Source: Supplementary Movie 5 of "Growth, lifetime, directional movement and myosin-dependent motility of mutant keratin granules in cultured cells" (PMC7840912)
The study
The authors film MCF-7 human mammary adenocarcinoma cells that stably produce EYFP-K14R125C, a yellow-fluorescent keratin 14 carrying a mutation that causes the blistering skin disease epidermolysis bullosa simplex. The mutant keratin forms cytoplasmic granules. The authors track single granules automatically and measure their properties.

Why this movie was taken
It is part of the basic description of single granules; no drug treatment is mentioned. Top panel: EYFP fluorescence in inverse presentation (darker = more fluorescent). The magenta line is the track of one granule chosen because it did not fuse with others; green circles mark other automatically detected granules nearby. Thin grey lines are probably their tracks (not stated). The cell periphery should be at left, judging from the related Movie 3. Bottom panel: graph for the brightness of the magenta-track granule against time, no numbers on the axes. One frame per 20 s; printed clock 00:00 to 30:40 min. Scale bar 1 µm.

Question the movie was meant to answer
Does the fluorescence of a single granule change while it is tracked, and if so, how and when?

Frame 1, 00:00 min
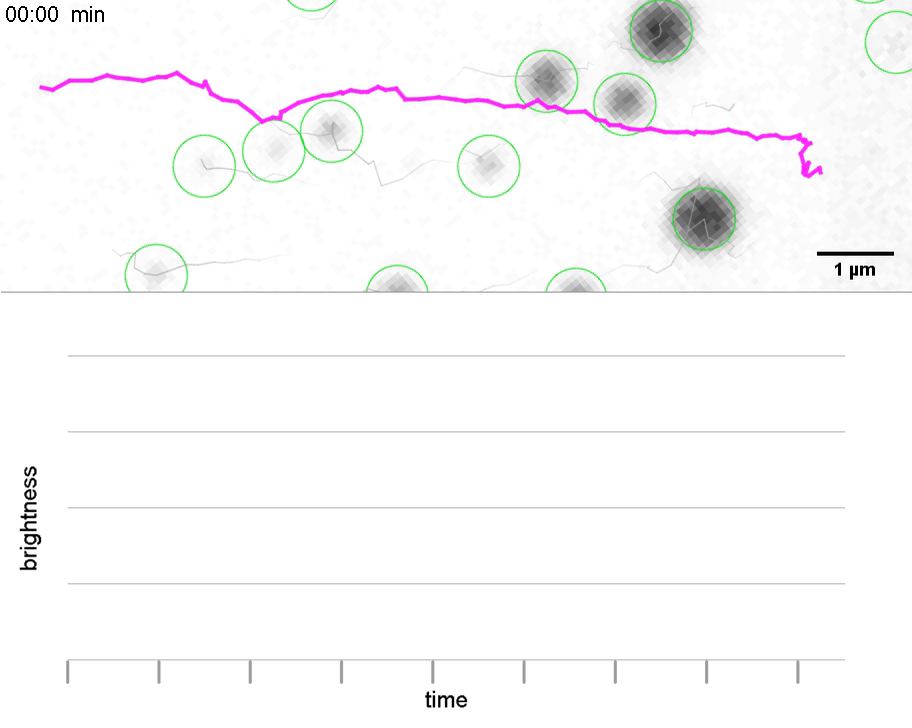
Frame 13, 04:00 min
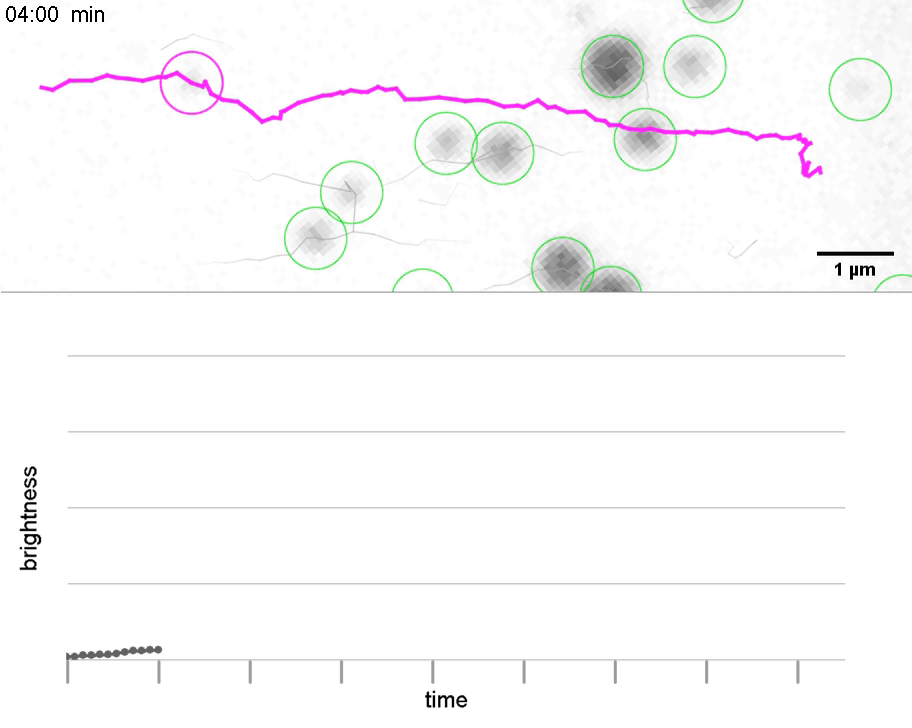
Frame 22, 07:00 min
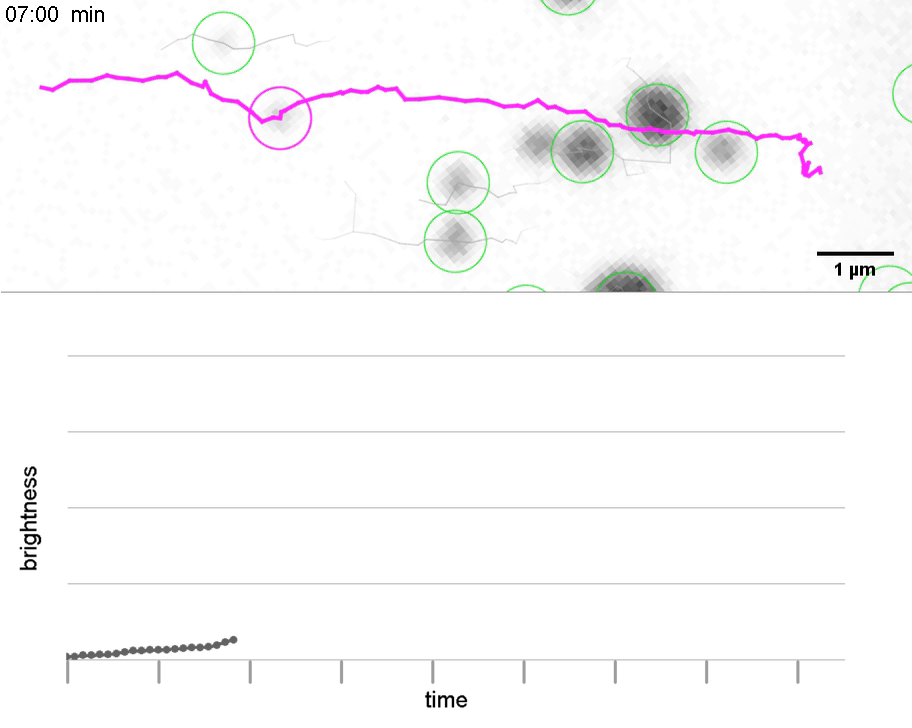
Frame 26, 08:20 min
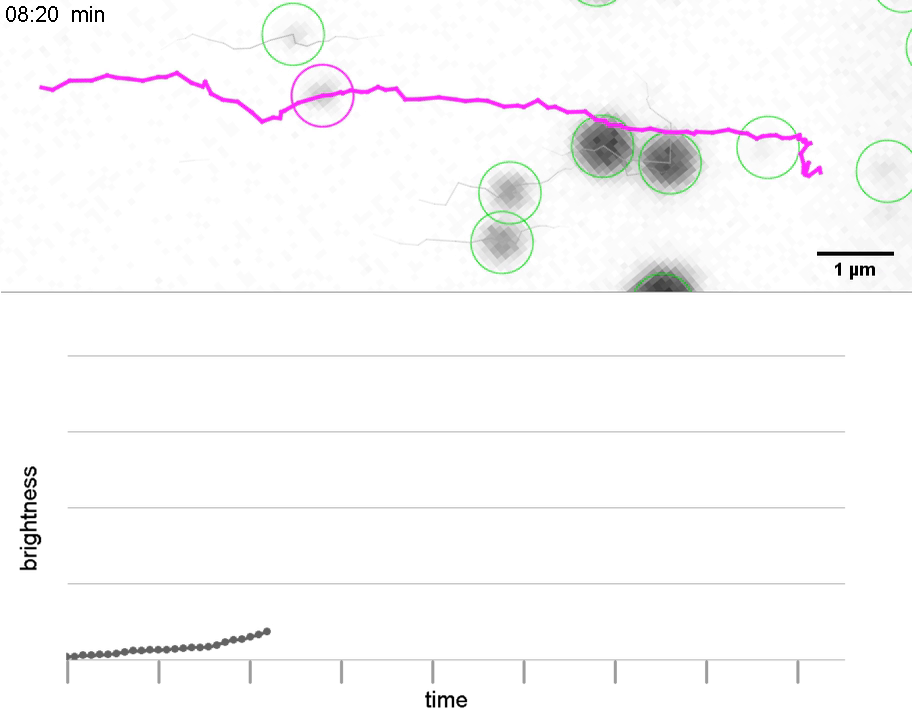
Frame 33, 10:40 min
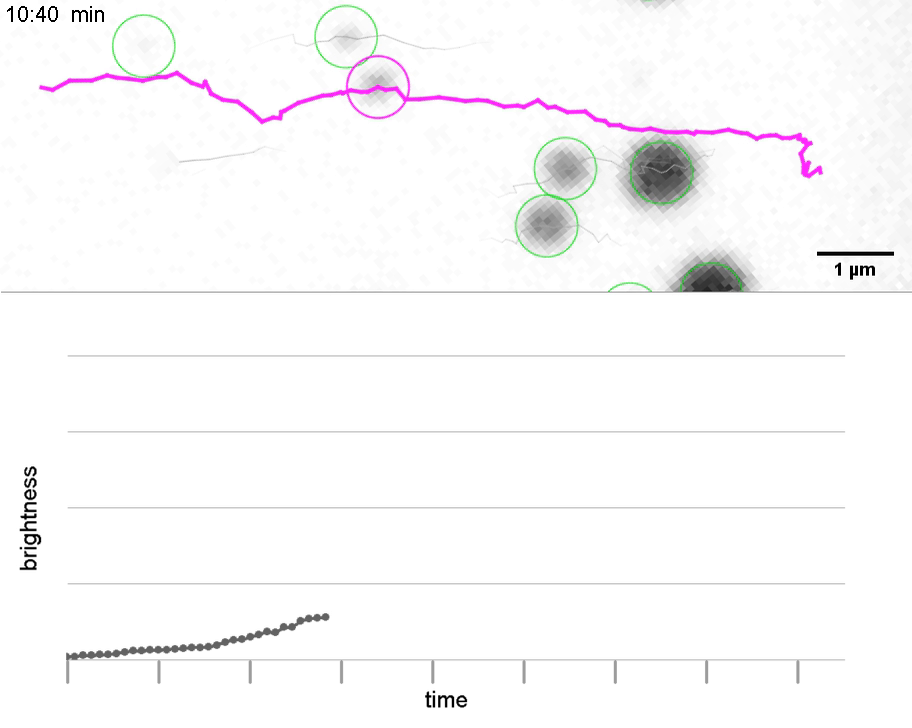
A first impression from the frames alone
Heavier granules repeatedly dissolve while lighter neighbours load, the reverse of Ostwald ripening. Seen: the heaviest early granule vanishes while lighter ones gain (00:00-04:00). A fused heavy granule dissolves while the lighter followed granule behind it loads fast (14:20-17:00). The large granule fades while the followed one and a lighter one farther back gain (19:20-22:00). The followed granule then dissolves while two initially lighter granules about 1.1-1.3 µm behind gain (26:00-30:20); one of these shows no visible fusion. Established: passive coarsening should favour large droplets at the expense of small ones. Inference: dissolution is actively switched per granule, for example by local modification of keratin, and is not driven by surface tension. Handover of keratin to neighbours is possible but unproven. Counter-example: a heavy granule stays dense between a dissolving one and the followed one until about 17:20.

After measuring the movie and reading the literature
Keratin granules dissolve mainly by place, not size
Mutant keratin clumps grow while they drift inward and dissolve on reaching an inner zone, so large clumps often vanish beside small growing ones mainly because they are farther in, and the growing ones gain slightly faster while a neighbour dissolves.

The first reader saw heavy keratin granules dissolve while lighter neighbours loaded, and read this as the reverse of Ostwald ripening, switched on granule by granule.

The events are real: 4 of 4 named heavy granules lose more than 90% of their signal while granules behind them gain. One rear granule also absorbs a small one; the other gains without visible fusion. But light granules dissolve in the same strip, and when the heavier of two neighbours is the outer one the pattern reverses, 10 pairs to 0. Farther out, both neighbours grow in 39 of 40 pairs.

Whole-cell movies show why. In Movie 1 (1,996 tracks) growth is nearly universal in the outer belt and gives way to loss just inside the ring of heavy granules. With the heavier granule inside, heavier-loses beats lighter-loses 828 to 66; with it outside, 43 to 328. The position profile holds in 3 of 3 cells, the reversal in 2 of 3; Movie 9 gives 5 to 6.

Size is not fully irrelevant. When depth is measured from the outer edge without mass weighting, position still predicts shrinkage better than mass (0.847 against 0.802), but both together reach 0.860 and heavy granules shrink more often at equal depth. In Movie 9 the two predict equally. Age, size and place are tied together by the inward drift, and nothing here separates them experimentally.

So the best reading is a conveyor: granules load on the way in and dissolve in an inner zone, heavy ones first because they are older and farther in. Reverse ripening is not supported, and the cause of the zone is untested. The source paper already reports the zone and maps growth and shrinkage in Fig 4D.

One by-product is not in the text or figures I opened. Growing granules gain faster while a heavy neighbour within 2.5 µm dissolves: about 11% in Movie 1 (22 of 24 sectors) and 26% in Movie 7 (12 of 16), not significant in Movie 9 (7 of 10). Among isolated growers measured in a fixed disc it appears in 3 of 3 cells. In Movie 1 it fades with distance, is absent 4-6 min earlier or later, and scales with the neighbour's loss. In Movie 7 one of four time placebos was itself negative. The paper proposes that released subunits are re-used; this would be local re-use. Transfer of keratin was not seen. Photoconverting one granule at the zone would test it.

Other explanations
1. Reverse Ostwald ripening (large dissolve because large): 5%. For: heavy shrink more at equal depth from the edge. Against: pair reversal in 2 of 3 cells, level pairs favouring the heavier, universal growth of heavy granules in the outer zone.
2. Ordinary ripening as main driver: 3%. Outside the zone nearly all grow together. Lighter losers exceed heavier losers in level pairs inside the zone (53 versus 25), but a dissolving granule is already lighter, so this is confounded.
3. Age or size threshold reached at about the same place: cannot be separated by these data; about 20% as a contributor. The needed test (hold granules back from the zone) is not in the control segments I used; blebbistatin segments were not analysed.
4. Independent switch in each granule: 10% as a modifier. Onsets scatter by about 1-2 µm and the line moves inward in Movie 5.
5. Height or focus loss: 5%. Movie 1 projects 5 planes and losses persist; volumetric test cannot be run.
6. Bleaching: unlikely, neighbours gain at the same time.

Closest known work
Nearest opened: PMC7840912 (source). Same cells, zone and Fig 4D map; it states that subunits are re-used. Left as new: the neighbour-pair test and the measured growth boost beside dissolving granules.
- PMC7177522 (opened, passages): model of mutant keratin particles moving inward and disassembling to a soluble pool. No single granules or neighbours.
- PMC4379186 (opened, passages): keratin cycle with peripheral sources, inner sinks and rapid diffusion of soluble subunits. Rapid diffusion would predict a shared pool rather than a local effect.
- PMC13643503 (opened, passages): reverse Ostwald ripening in BRD4 condensates, inferred from size distributions and simulation. Differs: nuclear, not position-gated, no tracked neighbour pairs in the passages read.
- PMC8217494 (abstract only): active coacervates resisting ripening.
- PMC8758715 (listing only) cites Brangwynne 2009 on P granules localised by controlled dissolution; not opened.
The last search, for exchange between neighbouring aggregates, gave nothing closer.

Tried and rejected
- 'Size adds nothing to position', from my first draft: withdrawn. True only with the mass-weighted ring (0.903 versus 0.903); with an unweighted depth mass adds 0.013 AUC and heavy granules shrink more at equal depth.
- 'Handover rests on one cell': replaced after testing Movies 7 and 9.
- Handover as segmentation crosstalk: fixed-disc and watershed measures agree on isolated granules.
- Competition from growing neighbours: none detected in Movie 1.
- First Movie 7 run used too long a scale bar; repeated at 12.8 px/µm.
- Movie 5 within Movie 1: unresolved.
- Not checked: the reader's three-granule geometry at 17:20.

